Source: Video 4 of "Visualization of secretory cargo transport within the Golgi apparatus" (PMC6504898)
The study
The authors use fast, high-resolution spinning-disk confocal microscopy (SCLIM) in living budding yeast, Saccharomyces cerevisiae, whose Golgi cisternae are scattered rather than stacked, to follow a secretory cargo together with resident Golgi proteins.

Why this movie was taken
It is part of a pulse-chase experiment in uso1-1 temperature-sensitive cells, in which ER-to-Golgi transport is blocked at 37°C. Heat-shock-inducible cargo is made and held in the ER at 37°C (30 min), then released by shifting to 24°C. Green: Axl2-GFP, a transmembrane cargo bound for the plasma membrane. Red: Mnn9-mCherry, cis-Golgi marker. Blue: Sys1-iRFP, trans-Golgi marker. Overlapping signals give mixed colours. Single merged panel, a close-up 3D reconstruction over time. The X/Y arrows and blue dot at lower left are software axes, not signal. No clock or scale bar is visible in the supplied frames. The matching figure probably used 16 optical slices 200 nm apart every 4.8 s, but this is not stated for the movie itself; the file has about 14 distinct time points.

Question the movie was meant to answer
How do the cargo, cis-Golgi and trans-Golgi signals at an individual cisterna change over time, and where is the cargo relative to the two markers?

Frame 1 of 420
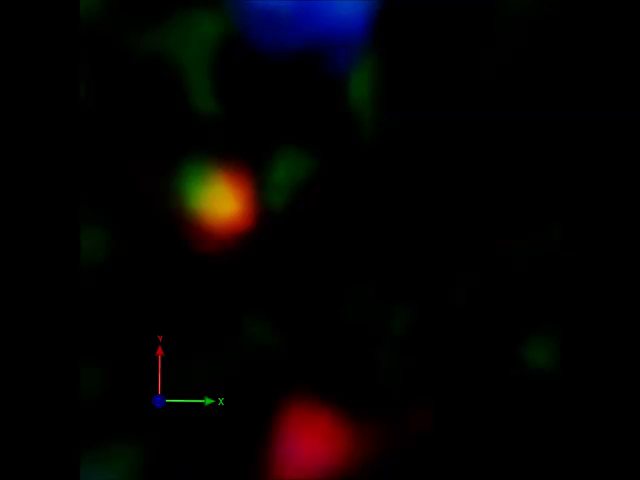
The secretory pathway of a yeast cell is restarting: with Uso1, the tether that helps ER-derived vesicles reach the Golgi, working again at 24°C, Axl2-GFP held in the ER can move forward. In budding yeast the Golgi cisternae are scattered, so each can be followed alone. From other work, a cisterna matures by losing early residents such as Mnn9, a mannosyltransferase subunit, and gaining late ones such as Sys1, probably as vesicles recycle the enzymes. The experiment asks whether cargo stays in a cisterna through that change, and where it sits within it.

One cisterna has already received cargo and is still cis in character: Axl2 overlaps Mnn9 across much of it, with no clear Sys1. The overlap is incomplete. Axl2 extends beyond Mnn9 on one side, while Mnn9 predominates on the other, suggesting that cargo and enzyme occupy partly separate zones, though these are near the resolution limit. A neighbouring Mnn9 cisterna, with perhaps a trace of Sys1, and a separate Sys1-rich trans cisterna show little or no cargo, so loading is uneven. The faint Axl2 patches nearby are probably cargo still in the ER or in carriers; without an ER marker, the frame cannot distinguish them.

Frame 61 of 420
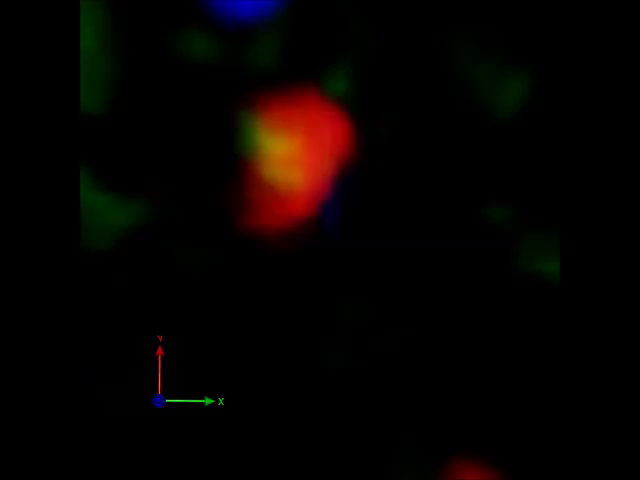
The cisterna remains cis in character, and its Mnn9 now far outweighs its Axl2. If this is the same cisterna, which moves considerably between time points, its Mnn9 region has more than doubled in one step while its Axl2 rose little. Axl2 is confined to a patch on one side, with a small part projecting past Mnn9. That fits the earlier idea of separate cargo and enzyme zones. However, the overlap was more even partway through, so the zones are either rearranging or being seen from a new angle as the cisterna turns.

The extra Mnn9 probably comes from recycling vesicles or fusion with another early cisterna, though neither is seen. The small Axl2 patch that first lay beside the cisterna stayed in place and brightened to a compact spot; the cisterna then moved over it, so it is no longer distinct. A site that stays put while the cisterna moves is more like an ER element, perhaps an exit site, than a free carrier. In other work, yeast cis cisternae often approach ER exit sites (PMC5810278). Some Axl2 seen within the Mnn9 outline may therefore still be in the ER. A faint Sys1 trace now borders the side away from the cargo, too weak to call the start of maturation.

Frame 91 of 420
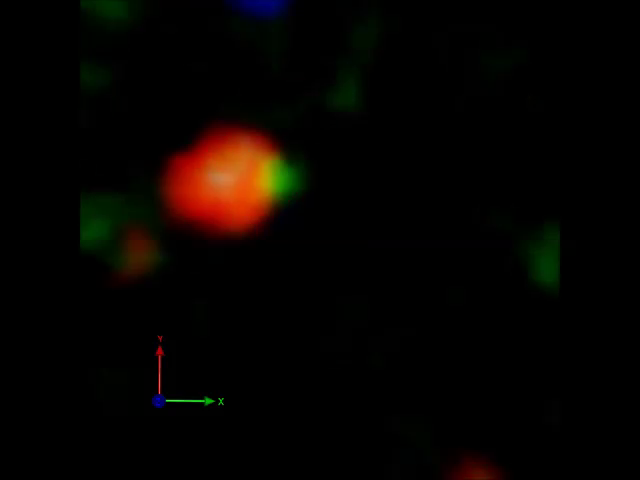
The cisterna is still cis, with Mnn9 dominating, but it now holds Axl2 more widely and may be acquiring its first trans component. Axl2 overlaps about half of the Mnn9 region instead of one patch, and a brighter Axl2 zone projects past Mnn9 on the side opposite the earlier projection. A pale area within the cisterna shows that some Sys1 now coincides with both other markers. This could be early Sys1 delivery by recycling vesicles, or the faint Sys1 that bordered the cisterna before, now lying in front of or behind it in this projection. With Mnn9 not clearly falling, maturation is not yet shown.

The projecting Axl2 sits where the fixed Axl2 spot was seen before the cisterna moved over it. It is therefore more likely that same site, probably ER or an exit site, now touching the cisterna's edge than a zone of the cisterna's own membrane. Contact of this kind could let the cisterna capture cargo, and its internal Axl2 has risen, but transfer itself is not seen. A small, dim Mnn9 structure with some Axl2 has also appeared nearby; its origin is unclear.

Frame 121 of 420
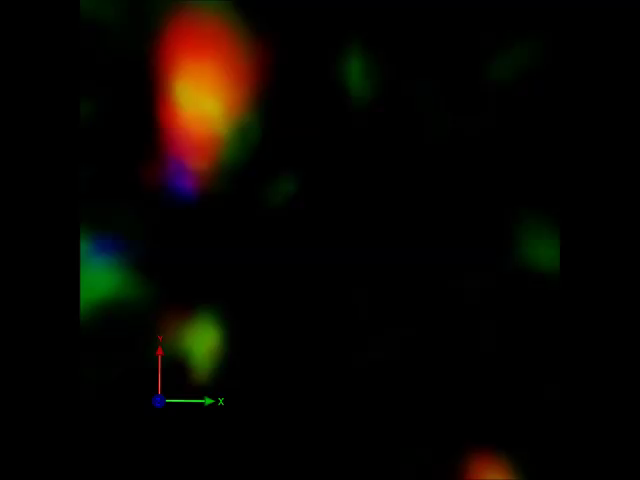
The cisterna may be starting its cis-to-trans transition. A distinct Sys1 zone now sits at one end, partly overlapping Mnn9, while Mnn9 still fills most of the elongated body. This is stronger evidence for a trans component than the earlier pale area, but a small trans cisterna docked or passing alongside would look similar. The Sys1-rich structure previously nearby is no longer in its former place and could be the source. Mnn9 has not declined and is at its highest so far, so replacement of cis by trans enzymes is not yet shown.

Axl2 is now concentrated in a band within the Mnn9 region, with a fainter extension along one flank, and little is detectable in the Sys1 zone. If the three belong to one cisterna, Sys1 has arrived before cargo occupies that zone. The cisterna has moved off the fixed Axl2 site, which remains in place but far dimmer, while the cisterna's own Axl2 has risen by about a third. This fits capture of cargo during the contact, but the site could also have dimmed or shifted in depth independently.

Nearby, an Axl2-rich structure carries some Mnn9, and another lies beside Sys1, so cargo loading differs among neighbouring compartments.

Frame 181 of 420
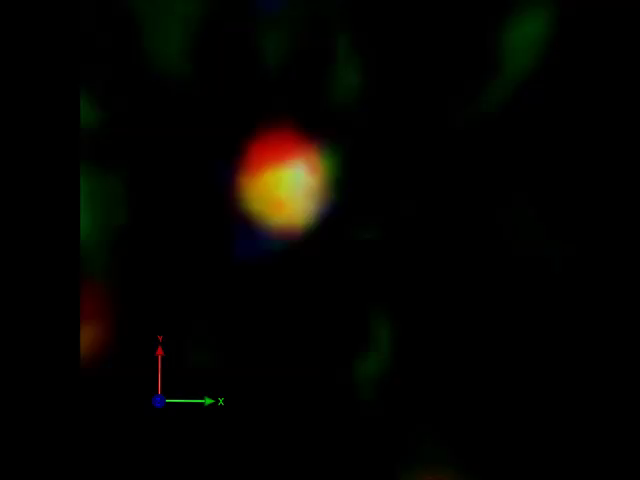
The cisterna is now densely loaded with cargo, and its cargo-rich part may be acquiring Sys1. Axl2 first spread through most of the Mnn9 region, then came to fill most of a smaller, rounder body, leaving a cap at one end with Mnn9 but almost no Axl2. This supports separate cargo and enzyme zones within one cisterna.

The compact Sys1 zone at the end did not last, but Sys1 was not lost. Midway, two faint Sys1 patches lay inside the cargo-bearing Mnn9 body with about as much signal in total, and now one brighter patch coincides with both other markers, away from the Mnn9-only cap, with faint Sys1 at the edges. Other work finds that late residents first collect as small puncta on early cisternae (PMC5047698), so this fits gradual Sys1 entry. Passing trans membrane or overlap in depth could mimic it.

A bright Axl2 structure touched the cisterna's far end midway and is no longer bright there. The cisterna's Axl2 rose during the contact but has since fallen back, so lasting delivery is not shown. The cisterna again lies over the fixed Axl2 site, which may add to its cargo signal. Its Mnn9 has fallen by nearly half since the previous note, which could reflect enzyme removal, fission or simply turning.

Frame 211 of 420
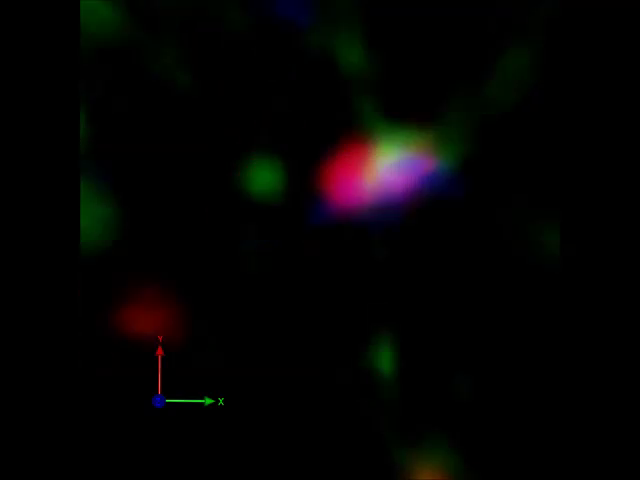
The cisterna now appears to be in cis-to-trans transition. Sys1 has more than tripled within one time step and overlaps Mnn9 along much of the body, instead of forming a pale patch or faint edge. Mnn9 is about a fifth weaker but still strong, and one end has Mnn9 with little cargo, so late residents seem to arrive before early ones leave. A trans cisterna pressed against it could look the same; persistence will decide.

Axl2 has fallen by roughly 40% and gathered toward one flank. It still covers about half of the Mnn9 region, and its brightest part lies where all three markers coincide. Cargo is thus set apart from the Mnn9-only end but not from Mnn9 altogether, although the cisterna has also moved and probably turned.

The compact Axl2 spot without detectable Mnn9 or Sys1 near the cisterna's former position is the fixed site seen before, uncovered as the cisterna moved off. It is therefore more likely an ER element than cargo that has just budded. Faint Axl2 strands reaching the cargo flank are probably ER, so some cargo there may lie outside the cisterna.

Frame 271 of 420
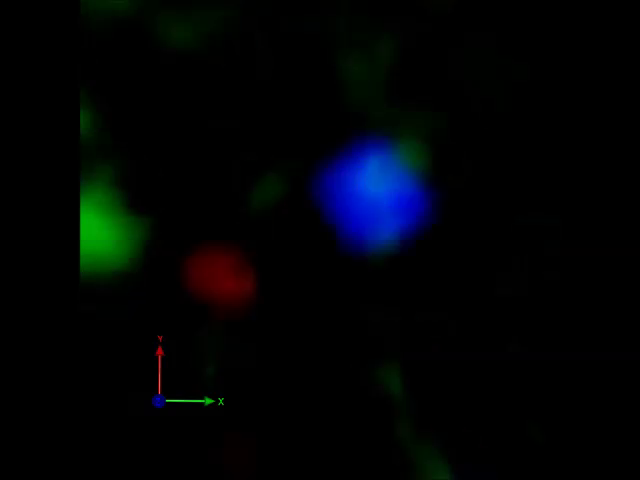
The cisterna has completed its cis-to-trans transition, at least by these markers. Mnn9 first shrank to a cap at one end, partly overlapped by Sys1, and is now undetectable there, while Sys1 strengthened and spread through the whole body over two time steps. This persistence favours maturation over a trans neighbour pressed against it. Mnn9 is probably retrieved in vesicles (COPI, from other work) to younger cisternae, though none is seen leaving. A dim Mnn9 body now lies nearby; it could be detached cis membrane, but a similar one was present before, so a moving neighbour is more likely.

Axl2 stayed with the cisterna as its residents changed. It was concentrated within the Sys1 zone, away from the last Mnn9 cap, supporting cargo-enzyme segregation, and now remains as weaker patches inside and a small spot at the flank. Axl2 elsewhere in the field did not fade, so bleaching is unlikely to explain the weakening. Export, spreading of cargo or a change in view remain possible. The flank spot could be a leaving carrier or adjacent ER.

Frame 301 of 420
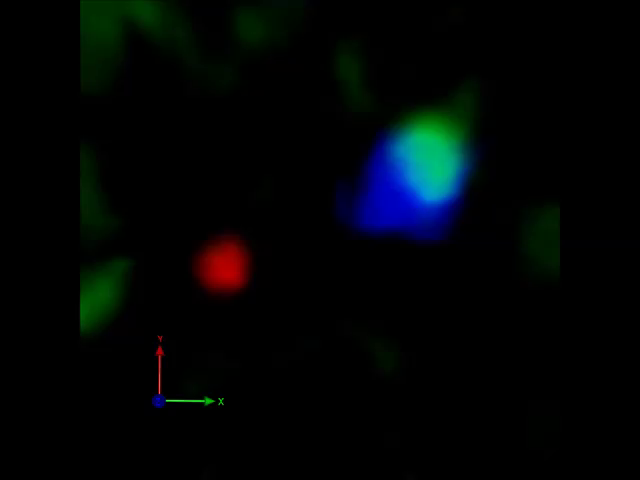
The cisterna keeps its trans identity and now holds abundant Axl2 in one zone. Sys1 still spans the body and no Mnn9 has returned, so the switch in residents looks lasting rather than a passing contact. Within one time step, Axl2 nearly tripled, from weak internal patches and a dim flank spot to a bright zone on that same flank, mostly overlapping Sys1 and projecting slightly beyond it. The rest of the Sys1 body has little cargo, so Axl2 appears to occupy a restricted domain of the trans cisterna, but Sys1 is as strong inside that domain as outside it.

A lasting loss of cargo by export therefore does not explain the earlier dimming. Cargo may have gathered from the patches, or a cargo-bearing compartment may have joined or come to overlie the flank, which would account better for such a sharp rise. Fusion was not captured. A faint Axl2 extension from the zone could be ER or a forming carrier. The neighbouring Mnn9 body is brighter but remains separate and has no detectable cargo.

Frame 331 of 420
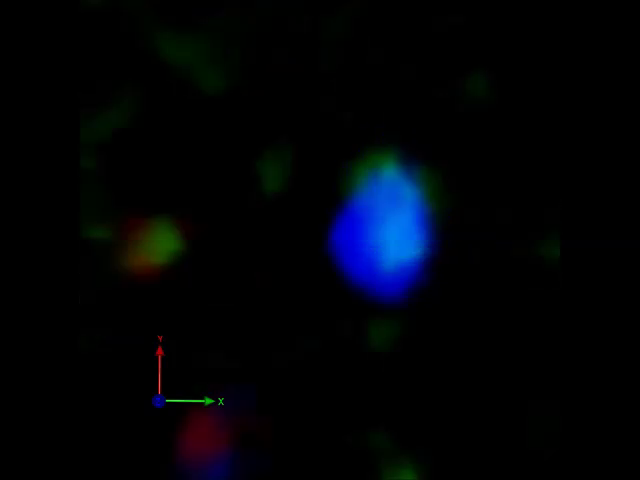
The cisterna is now a strongly trans compartment that still carries cargo: Sys1 has brightened and fills the whole rounded body, Mnn9 remains undetectable, and Axl2 overlaps Sys1 over a wider, dimmer area. The compact cargo zone of one time step ago has given way to a band running along much of one side, leaving the opposite side and base with Sys1 but little Axl2. Cargo may have spread within the trans membrane, some may have left, or the cisterna may have turned; no departing carrier is seen. The short-lived bright zone could also have been a cargo-bearing neighbour overlying the flank, so it need not have been a lasting addition.

Faint Axl2 fringes beyond Sys1 at the narrow end could be forming carriers or nearby ER.

Nearby, one Mnn9 structure now overlaps Axl2, while another lies against Sys1. Either could be the earlier cargo-free Mnn9 body, so new cargo loading there cannot be claimed.

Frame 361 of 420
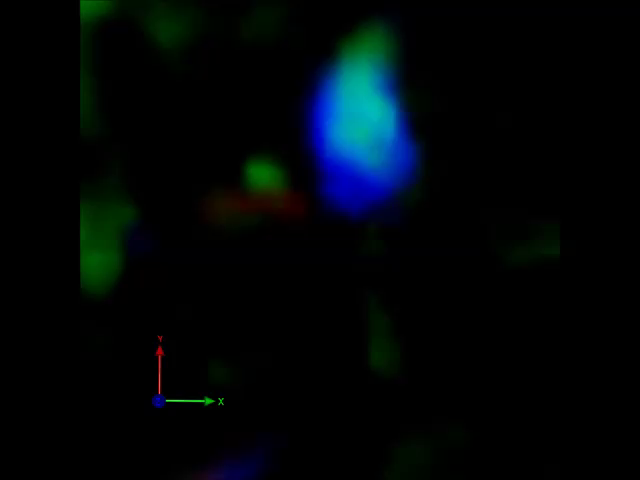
The trans cisterna keeps its Sys1 identity and again shows abundant cargo, so the previous dimming probably did not mark lasting export. Within one time step, Axl2 has nearly doubled while Sys1 changed little, becoming strong across the centre and narrow end of the Sys1 body and leaving Sys1 with little cargo at the base and along one edge. Mnn9 remains undetectable. Because Axl2 has risen and fallen repeatedly since the switch, turning or overlying membrane may explain part of this increase, as could new cargo input.

Axl2 also projects past Sys1 at the narrow end, where only a faint fringe lay before. Its continuity with the internal cargo suggests a Sys1-poor cargo zone, perhaps one preparing for export. However, the narrow end now reaches a place where a faint Axl2 strand, probably ER, was often seen, so overlying ER could contribute, and nothing is seen detaching.

Nearby, a compact Axl2 spot abuts a thin, dim Mnn9 structure with little overlap. The spot lies at the fixed Axl2 site seen repeatedly before and has brightened. An ER element, perhaps an exit site, with a young cisterna beside it is therefore more likely than a free carrier.

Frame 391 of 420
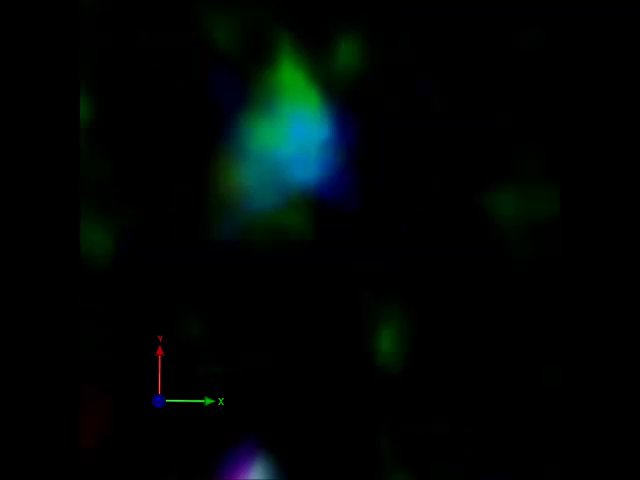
The trans cisterna is becoming relatively richer in cargo as its Sys1 falls by about half and loses its solid outline, while its total Axl2 changes little. Axl2 now covers most of the body, and the Sys1-only base and edge have shrunk to a dim margin on one side. The Axl2 projection at the narrow end has lengthened and brightened. It has moved with the cisterna, and a faint Axl2 patch near its old position is now separate from it, which favours a Sys1-poor cargo zone of the cisterna, although ER remains possible. Cargo may be kept or gathered for export as Sys1 is retrieved or dispersed, but no carrier detaches. Sys1 was steady until this single-step drop, so bleaching is an unlikely cause; turning or a change in depth is not excluded.

A trace of Mnn9 with Axl2 borders one flank. The cisterna has moved over the place where the Axl2 spot and thin Mnn9 structure lay, and neither is now distinct, so they probably lie against it; this is not good evidence that Mnn9 has returned. The extra Axl2 could partly be theirs.

A separate, partly cropped cisterna shows Mnn9 and Sys1 overlapping, with Axl2 on one side, consistent with transition.

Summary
Budding yeast Golgi cisternae are scattered, and other work shows that each matures by exchanging early residents for late ones, probably through vesicle recycling. After the shift to 24°C, ER-held Axl2 can move forward again. The movie has no clock; its 14 time points would span about a minute if the figure's 4.8 s interval applies.

From frame 1 to about 181 the followed cisterna was mainly cis. Its Axl2 rose more than threefold up to the time point before 181, partly as it moved back and forth over a fixed Axl2 site that is probably ER. Faint Sys1 appeared from frame 61 and rose slowly within or against the Mnn9 body (91, 121, 181), then more than tripled by 211. Mnn9 peaked at 121, shrank to a cap and was undetectable by 271, so its loss after 181 took three time steps, perhaps 15 s. The Mnn9 and Sys1 peaks (121 and 361) lie eight steps apart, about 38 s on the same assumption, close to the 46 ± 20 s reported for this marker pair in wild-type cells (PMC5047698). Axl2 was lowest at 271, just after the switch, then returned. At 391 Sys1 had halved and Axl2 extended beyond it. Vesicle recycling, cargo transfer from the fixed site and carrier departure were never seen.

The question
Partly answered. In the cisterna followed, Mnn9 gave way to Sys1 while Axl2 remained, which supports cargo staying in a maturing compartment (frames 1, 121, 211, 271, 331, 391). While the cisterna was cis, most Axl2 lay within the Mnn9 region but covered only part of it. At 211 its brightest part lay where all three markers met, away from the Mnn9-only end. Before 271 it lay almost wholly in Sys1 and outside the last Mnn9 cap. Later it filled part of the Sys1 body, with Sys1-only regions (331), and projected past Sys1 at the narrow end (391). Cargo thus separated clearly from Mnn9 only during the switch, and afterwards occupied a domain largely within Sys1.

Fast movement, turning, neighbouring compartments and near-resolution overlap leave identity and zone boundaries uncertain, and signal in a rendered view is only a rough measure of amount. One cisterna cannot give general kinetics, and the movie ends before cargo export.

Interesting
1. Sys1 entered early and unevenly. A compact zone at one end (121) was followed by faint patches inside the Mnn9 body with similar total signal, then a brighter patch (181), before the sharp rise at 211. This fits late residents starting as small puncta on early cisternae (PMC5047698), but brief contacts with trans membrane could also contribute. Moderate confidence; faster imaging with a photoconverted trans resident would show whether Sys1 is added by contact.

2. A small Axl2 site stayed in nearly the same place while the cisterna moved over or against it (61, 91, 181) and was seen alone when the cisterna moved off (121, 211). It was dim after the contact at 91, when the cisterna's Axl2 had risen, which fits cargo capture by cis cisternae at ER exit sites (PMC5810278). It also dimmed later without a visible contact by this cisterna (271), so transfer is unproven. Low to moderate confidence; test with ER and Sec13 markers and photoactivated cargo.

3. The Axl2 projection at the trans cisterna's narrow end lengthened as Sys1 dimmed (361-391). It could be an export domain forming while residents are retrieved. Moderate confidence in the projection, low in its function; follow it longer with clathrin or Sec7, and ask whether blocking clathrin adaptors or exomer alters it.

